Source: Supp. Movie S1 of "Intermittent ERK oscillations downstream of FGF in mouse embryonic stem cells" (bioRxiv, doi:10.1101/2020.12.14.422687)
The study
The authors use live sensors in mouse embryonic stem cells to measure the activity of the kinase ERK in single cells over short times, under constant culture conditions and at defined doses of the ligand FGF4.

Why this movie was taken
It is part of the first description of the sensor in living cells. The E14tg2a-derived cells carry a single copy of ERK-KTR-mClover in the Hprt locus (shown in grey). When ERK phosphorylates the sensor, it is exported from the nucleus, so a high cytoplasm-to-nucleus ratio means high ERK activity. Two panels, labelled in the movie: left, serum + LIF with a MEK inhibitor (MEKi, PD0325901), which blocks the kinase that activates ERK; right, serum + LIF alone. Single confocal frames; the paper gives a 20 s interval for these recordings, but the exact spacing in this file is not certain. The printed clock runs from 0 to 101 min. Scale bar 20 µm.

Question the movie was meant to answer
How is the sensor distributed between nucleus and cytoplasm in individual cells over time, and does this depend on MEK activity?

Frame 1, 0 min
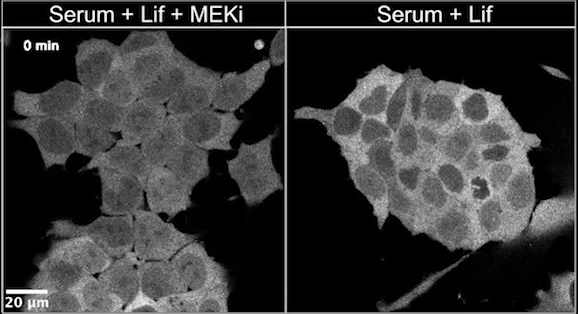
These mouse embryonic stem cells carry ERK activity as a running balance of nuclear import and export. From other work, they secrete FGF4, which acts through FGF receptors, Ras and Raf to activate MEK, and MEK phosphorylates ERK; serum can add to this input, while LIF supports self-renewal through STAT3. Active ERK phosphorylates ERK-KTR-mClover, favouring its export; phosphatases reverse this and let the sensor re-enter, so its location can follow ERK within minutes. The experiment asks whether single cells hold a steady level or fluctuate, and whether MEK is required.

With MEK blocked, the sensor is spread almost evenly, and many nuclei are only slightly dimmer than their cytoplasm, consistent with low ERK activity. In serum + LIF, most cells exclude the sensor from the nucleus, so ERK is active, but unequally: strongly depleted nuclei lie beside nuclei close to cytoplasmic level, although all share one medium. A single frame cannot tell stable differences from pulses caught at different phases.

One cell inside the colony has a very dark body notched by sensor-filled cytoplasm. This is probably a folded interphase nucleus that has exported most of its sensor. Condensed mitotic chromosomes would also exclude it, and then its ratio would not report ERK; one frame cannot exclude that.

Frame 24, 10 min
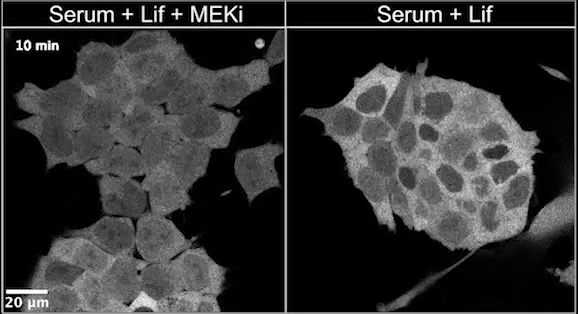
In serum + LIF, individual cells switch ERK activity on and off within minutes and out of step, so the unequal ratios at the start were at least partly different phases of pulses. One cell near the colony's upper edge began with strong export; its nucleus refilled by about 3 min, its bright cytoplasmic rim faded, and it stayed nearly even. An interior neighbour did the reverse: its nucleus emptied between 2 and 4 min, stayed darkest to 9 min, and was refilling by 10 min. Two neighbours on the right flank fire twice: the upper was already depleted at the start and the lower depleted by 2 min, both eased by 5 to 7 min, and both empty again at 9 to 10 min. Opposite changes in a shared medium argue for cell-level control, probably negative feedback and phosphatases ending each pulse.

With MEK blocked, cells shift shape but none makes a comparable switch, suggesting that pulses need MEK.

The notched nucleus keeps its folded outline while refilling almost to cytoplasmic level, as expected of an interphase nucleus that re-imports its sensor.

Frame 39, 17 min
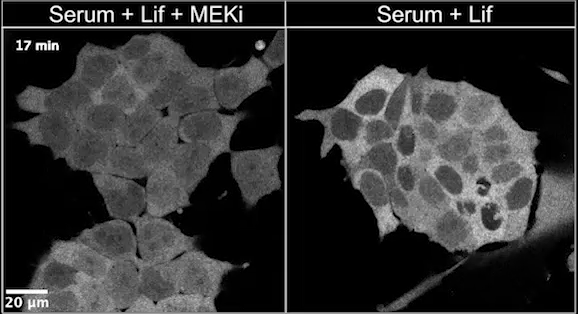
ERK pulses end and begin again in the same cells, so a cell can fire repeatedly under constant serum + LIF. On the right flank, two neighbouring nuclei that had expelled the sensor by 10 min refill together and are close to cytoplasmic level by about 14 min. The nucleus just below them refills until about 13 min, then empties again by 17 min, consistent with renewed MEK input after phosphatases and feedback have lowered ERK activity.

Onset can be faster than recovery: near the lower edge, a nucleus that looked smooth and even at the start goes from partly filled to almost empty within about a minute and stays so, its fold now outlined by bright cytoplasm. The notched nucleus above it, dark at the start and refilled by 10 min, empties again at 13 to 14 min, perhaps by chance, perhaps through local FGF4. A high surface-to-volume ratio may speed export from such folded nuclei.

With MEK blocked, cells move and nuclei shift, but none shows a comparable pulse.

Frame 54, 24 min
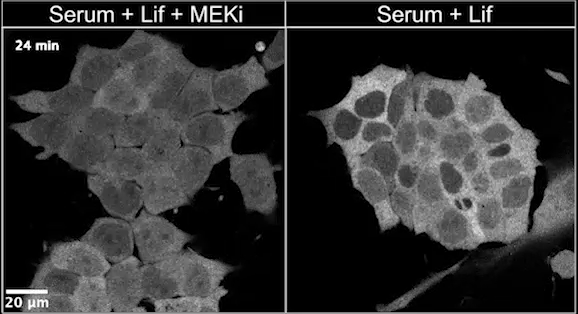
ERK activity falls in one group of cells while it rises in others, so the serum + LIF colony keeps pulsing out of phase. The folded and notched nuclei, nearly empty at 17 to 18 min, largely refill by 20 min and approach cytoplasmic level by about 21 min. The right-flank nucleus that had re-emptied refills alongside them, probably as phosphatases and feedback lower ERK activity and the sensor is re-imported. Recovery can therefore take only minutes.

Next to them, a small two-lobed nucleus empties between about 21 and 22 min while its cytoplasm brightens, as expected if existing sensor is exported. Farther up the right flank, one nucleus dips around 19 min and refills, while its neighbour above darkens progressively to 24 min. The uppermost cell on the left keeps its cytoplasm brighter than its nucleus throughout, but export peaks at 18 to 19 min and eases by 21 to 23, so long activity can carry ripples. Its left neighbour partly refills at 20 to 22 min, then empties again by 24.

With MEK blocked, cells spread and shift, but none shows a comparable pulse.

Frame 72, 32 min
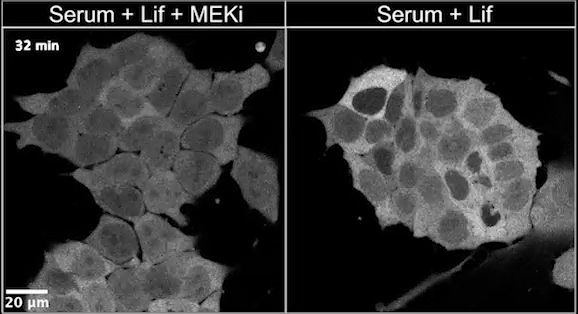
Cells at the upper left switch ERK separately although they touch, so activity that looked steady there is partly a train of pulses. The left one's nucleus is darkest around 25 min and refills by about 28, its cytoplasm dimming as expected if existing sensor is re-imported. The one below it empties at 29 to 30 min and recovers by 31 to 32. The one above them eases around 28 to 29 min, then expels its sensor more strongly at 30 to 31 with a bright cytoplasm. Each cell probably follows its own feedback and phosphatases.

Elsewhere pulses keep their own timing. An interior left nucleus is emptiest at 25 to 26 min and largely refilled by 30; the small right-flank nucleus stays empty until 28 min, then refills within a few minutes. Near the lower edge, the folded nucleus dips modestly around 28 to 29 min, recovers, then empties sharply between 30 and 32 min. Two small nuclei above it darken more gradually, as does an angular nucleus on the left. The two-lobed nucleus shrinks as it fades, so it may have left the focal plane rather than ended its pulse.

With MEK blocked, cells reshape but none shows a comparable swing.

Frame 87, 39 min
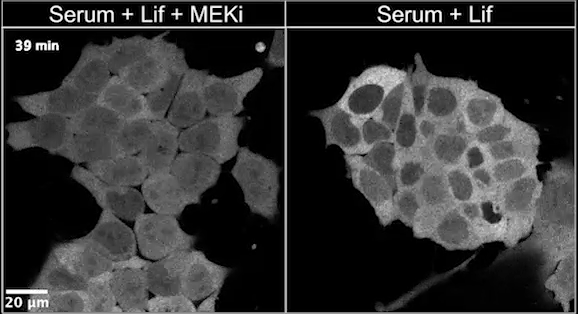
ERK completes a whole pulse in one small interior cell in about five minutes. Its nucleus is near cytoplasmic level at 33 min, sharply depleted by 34, stays so until about 37, and has largely refilled by 38 to 39. This cell, beside the round nucleus at the upper edge, also fired at 3 to 10 min; both pulses are equally deep, but this one lasts about half as long. Such a brief pulse probably needs rapid feedback and phosphatases as well as MEK input.

Other cells show that activity can be adjusted mid-course. The persistently active upper-left cell again partly refills its nucleus around 34 to 36 min, then expels the sensor by 37, so its "long" activity may be closely spaced or merged pulses. A small notched nucleus in the right interior does much the same, emptying again by 38 to 39 min. The oval nucleus nearby stays depleted until about 37 min, then refills, whereas the folded nucleus at the lower edge stays almost empty throughout, so pulse duration varies widely.

With MEK blocked, cells again move and reshape without a comparable pulse.

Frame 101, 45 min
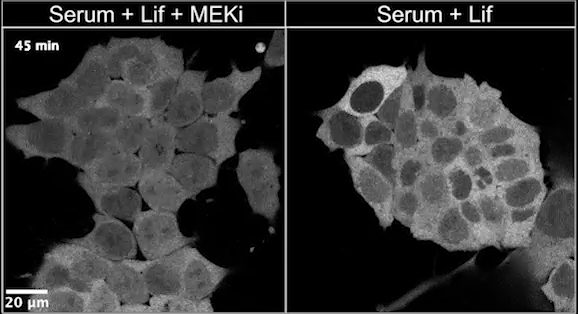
ERK shuts off in cells that had been strongly active while neighbours switch on, so the serum + LIF colony keeps pulsing out of phase. The folded nucleus near the lower edge, nearly empty until 40 min, begins refilling at 41 and is close to cytoplasmic level by 43 to 44; the small dark nucleus in the interior recovers alongside it. A long active phase can thus end within minutes, probably because phosphatases and feedback outweigh MEK input.

Just beside them, the oval nucleus empties again, becoming darkest around 43 to 44 min, and a large right-flank nucleus that was near cytoplasmic level darkens more gradually from about 41 to 44. Near the upper edge, a round nucleus dips at 41 to 43 min and partly refills. The upper-left cell still excludes its sensor. A flat cell outside the colony also shows a clearer nucleus by 44 min, but focus drift could contribute.

With MEK blocked, none shows a comparable pulse.

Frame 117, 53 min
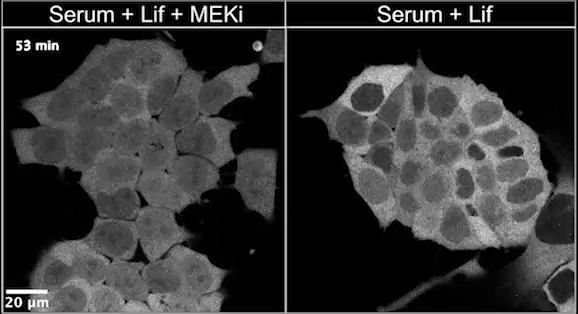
ERK switches on abruptly in several serum + LIF cells while neighbours switch off. The small elongated nucleus on the right flank, only partly depleted at 47 min, is almost empty by 49 and stays so to 53. On the left flank, an angular nucleus empties by 47 min, then partly refills from about 51. The notched, two-lobed nucleus beside the oval one refills over 47 to 50 min, becoming rounder and nearly even, while the small nucleus above it dips at 47, eases, then empties sharply by 51 to 53.

The persistently active upper-left cell again partly re-imports its sensor, at 47 to 50 min, then expels it, supporting repeated or merged pulses. At the lower edge, a cytoplasm brightens beside a dark, shrinking nucleus, suggesting export, though that nucleus may be leaving focus.

Two flat cells outside the colony also deplete their nuclei, the lower one sharply by 49 min, making ERK activation there more likely than focus drift alone.

With MEK blocked, cells reshape without comparable pulses.

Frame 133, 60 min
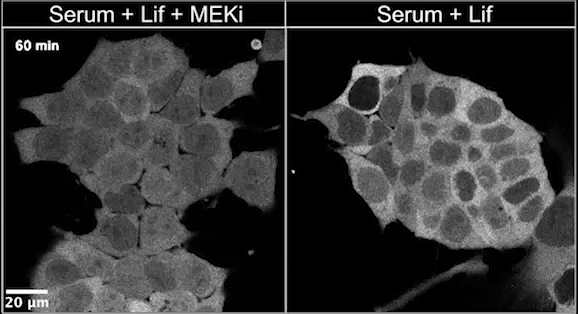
ERK runs through two brief pulses at the edge of the serum + LIF colony. A cell on the upper right flank starts with a partial step: its cytoplasm brightens and its nucleus dims slightly from 53 min, then it expels its sensor sharply at 57 to 58 and largely refills by 60. At the lower edge, a nearly even cell excludes the sensor by 56 min and loses that contrast by 59 to 60, though movement through focus may exaggerate the change. Feedback and phosphatases can probably outweigh MEK input within minutes.

The small elongated right-flank nucleus and its smaller neighbour, almost empty at 53 min, refill by about 56. The lower-edge cell with the shrinking nucleus refills at 54 to 55 while its cytoplasm dims, which favours a real pulse over focus loss alone. The upper-left cell relaxes slightly around 55, then exports more strongly to 60. The large flat cell outside the colony is most depleted at 54 to 57 min and begins refilling by 59 to 60, so it pulses too.

With MEK blocked, none shows a comparable pulse.

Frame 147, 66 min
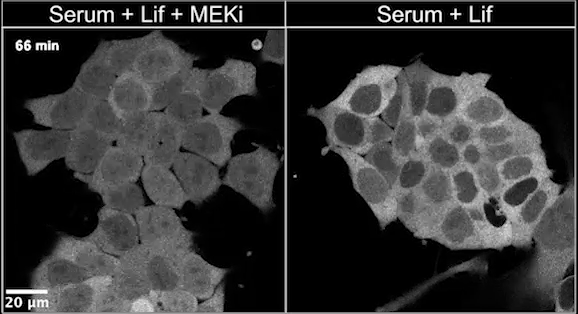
ERK fires again in the folded nucleus at the lower edge, its third and deepest export after those starting at about 11 and 31 min. Smooth, oval and nearly even until 61 min, it is almost empty by 62 to 63 and stays so to 66, its fold again outlined as the cytoplasm brightens. Onsets 20 and then 30 min apart show that a cell need not keep a regular rhythm.

The persistently active upper-left cell also reaches its deepest exclusion so far, at 62 to 64 min, then refills clearly by 65 to 66. Its cytoplasm is still brighter than the nucleus, so ERK is lower, not off. Just below it, a small angular cell completes a brief pulse: its nucleus empties between 61 and 62 min, stays dark through 63 and is nearly even by 66. The larger left-flank nucleus beside it darkens more slowly and remains depleted. A round nucleus at the upper edge and an interior one darken from about 64 min, and the elongated right-flank nucleus is almost empty by 66. Outside the colony, the large flat cell has refilled its nucleus by about 64.

With MEK blocked, cells only move and reshape.

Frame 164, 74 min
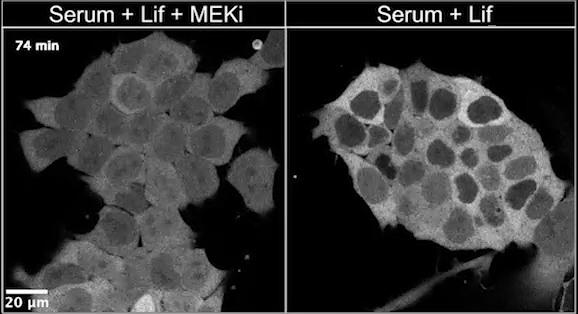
ERK switches back on in the upper-left cell after its longest ease so far. Its nucleus fills further to about 70 min, the fullest yet, then empties by 71 as the cytoplasm brightens, strengthening the case for successive pulses over one long active state.

The folded nucleus at the lower edge ends its third pulse: it stays almost empty until 70 min, then fills through 71 to 73 and is only moderately dimmer than cytoplasm by 74. Its fold becomes hard to see as the contrast with the cytoplasm disappears.

Onset is again abrupt: the large upper-right nucleus, fairly full at 73 min, is sharply depleted by 74 with a bright cytoplasm. A small nucleus in the right interior also darkens, and the elongated right-flank nucleus, refilled from 69 min, empties again. Their near-coincidence could be chance or shared local FGF4. On the left, an oval nucleus refills at 73 min just as its neighbour empties, so adjacent cells still switch oppositely.

With MEK blocked, cells reshape without comparable pulses.

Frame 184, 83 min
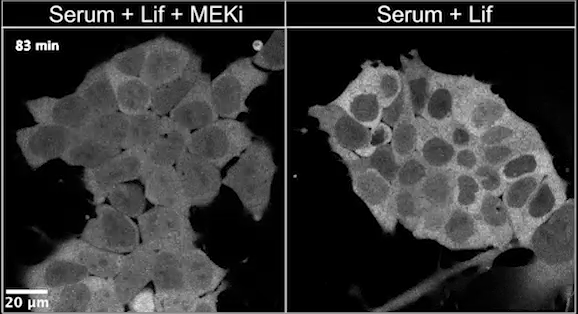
ERK completes several short pulses in serum + LIF, and the upper-left cell keeps firing, with minima about seven minutes apart. Its nucleus partly refills by 76 min, empties again by 77, is almost empty at 79 to 80 and has largely refilled by 83. The small cell beside it dips at 76 to 77 and recovers by about 80. The large upper-right cell, which switched on at 74 min, exports most strongly at 75 to 76, then re-imports its sensor until it is nearly even by 80; its bright cytoplasm fades as the nucleus fills. It stays quiet to 83, so probably phosphatases and feedback have reset it.

The dark left-interior nucleus and a right-interior one refill between 77 and 80 min, while a lower right-flank nucleus, fairly full at 74, empties by 77. By 83, a nucleus farther up that flank and the small angular upper-left cell have newly switched on, the latter for a second time since 61 min. Local FGF4 may help, but the staggered onsets still point to cell-level timing.

With MEK blocked, cells reshape without comparable pulses.

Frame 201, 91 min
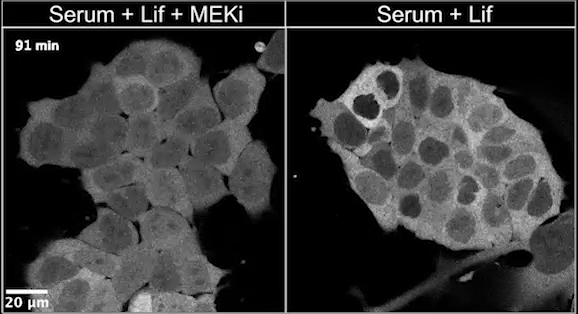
ERK switches on almost together in two neighbouring serum + LIF cells, after staying out of step for most of this interval. The upper-left cell's partly filled nucleus empties moderately by 86 to 88 min, regains some sensor by 90, then is almost empty at 91. The nucleus of the cell above it, nearly even until 88, darkens slightly by 90 and is also strongly depleted at 91, with a bright cytoplasm. Shared local FGF4, or a common history if they are sisters, could align them, but one coincidence does not show coupling.

The small angular cell just below the pair ends its second pulse meanwhile, its nucleus refilling by 86 min, so any local cue is not obeyed by every neighbour. A lower-left interior nucleus, close to cytoplasmic level through 88, is clearly depleted by 90, while the dark upper right-flank nucleus refills early in the interval and is only slightly dimmer than cytoplasm by 91.

With MEK blocked, cells reshape without comparable pulses.

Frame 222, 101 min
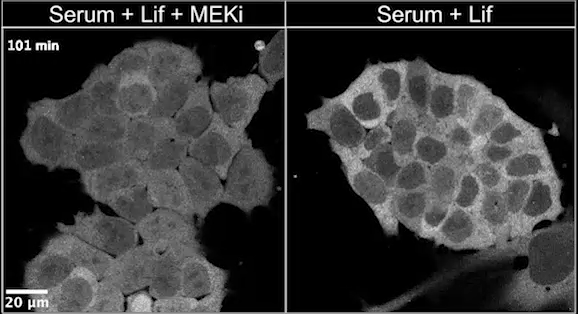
ERK switches off at different times in the two upper-left cells that had switched on together, so their shared onset did not lock them into step. The upper cell re-imports most of its sensor by 94 min; its neighbour stays almost empty until then, refills through 96 to 97, then dims slightly again by 101. Each cell's own feedback and phosphatases probably set when its pulse ends, whatever aligned the starts.

Other cells fire briefly. The angular left-interior nucleus empties between 91 and 94 min, stays dark at 96 and is largely refilled by 99, while a small right-flank nucleus is sharply depleted from 95 to 98. At the lower edge, a cell excludes its sensor and brightens at 97 to 99, where one did at 56, so perhaps for a second time. The notched interior nucleus refills by 94, then empties again by 97. The large left-flank nucleus stays moderately depleted throughout, so steady intermediate activity coexists with pulses.

With MEK blocked, cells reshape but none pulses comparably through to the end. The large, reversible sensor movements thus depend on MEK activity, while their staggered timing in one medium points to control within each cell.

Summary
Mouse embryonic stem cells carry ERK activity as a balance between MEK-driven phosphorylation and its reversal by phosphatases. The sensor reports that balance by leaving the nucleus when phosphorylated and returning when not. In serum + LIF, cells differed from the first frame, and individual nuclei emptied and refilled within minutes to the end at 101 min. One small interior cell fired twice to equal depth, for about eight minutes (3 to 10 min) and then about half that (33 to 39 min). A folded nucleus at the lower edge emptied three times, from about 11, 31 and 62 min, for 8 to 10 min each. A cell at the upper left kept its cytoplasm brighter than its nucleus throughout, yet its nuclear level rose and fell every 6 to 11 min from the start, most deeply after 60 min. Others held intermediate levels. Neighbours often switched in opposite directions in one medium, so timing is probably set within each cell, plausibly by negative feedback. From other work, secreted FGF4 is a major input, but the movie does not show it. With MEK blocked, cells moved and reshaped, and most nuclei stayed only slightly dimmer than cytoplasm.

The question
In serum + LIF, the sensor's distribution varies between cells and changes repeatedly within them, from nearly even to almost excluded from the nucleus. With MEK blocked, it stays close to even and no cell showed a comparable swing. The frames at 0, 24, 53, 74 and 101 min show this contrast; the folded nucleus, even at 61 min and almost empty at 63, shows a switch. The movie answers clearly for these two colonies, but only partly in general: there is one field per condition, and no inhibitor washout or vehicle control. In another mouse ES line with a FRET sensor, ERK pulses about 10 min wide also vanished with this inhibitor (PMC10257726). Focus drift limits individual small nuclei, though not the overall contrast.

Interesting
Neighbours sometimes switch on almost together, as two upper-left cells did at 91 min, then switch off separately. Local FGF4, which in ES colonies acts mainly on nearest and second-nearest neighbours (PMC8602943), or shared history as sisters could align onsets. I am unsure, because most neighbours are out of step and chance coincidence is likely. Lineage tracking, cross-correlation against shuffled cell positions, and Fgf4-mutant cells given constant FGF4 would test it.

The strongest exclusion often appears in small, notched or elongated nuclei (24, 53 and 66 min). Shape might speed export, or these may be optical slices with less out-of-focus signal. Export itself may also reveal the notch: the folded nucleus looked smooth and oval between its pulses. Confidence is low. Z-stacks with a nuclear marker and an export-dead sensor would separate these.

Large, flat cells outside the serum + LIF colony deplete their nuclei too, and one refilled by 64 min, a slower swing than most colony cells show. They may be differentiating cells with different ERK dynamics. Activation is likely, their identity a guess. Staining for NANOG and differentiation markers after tracking would test it.

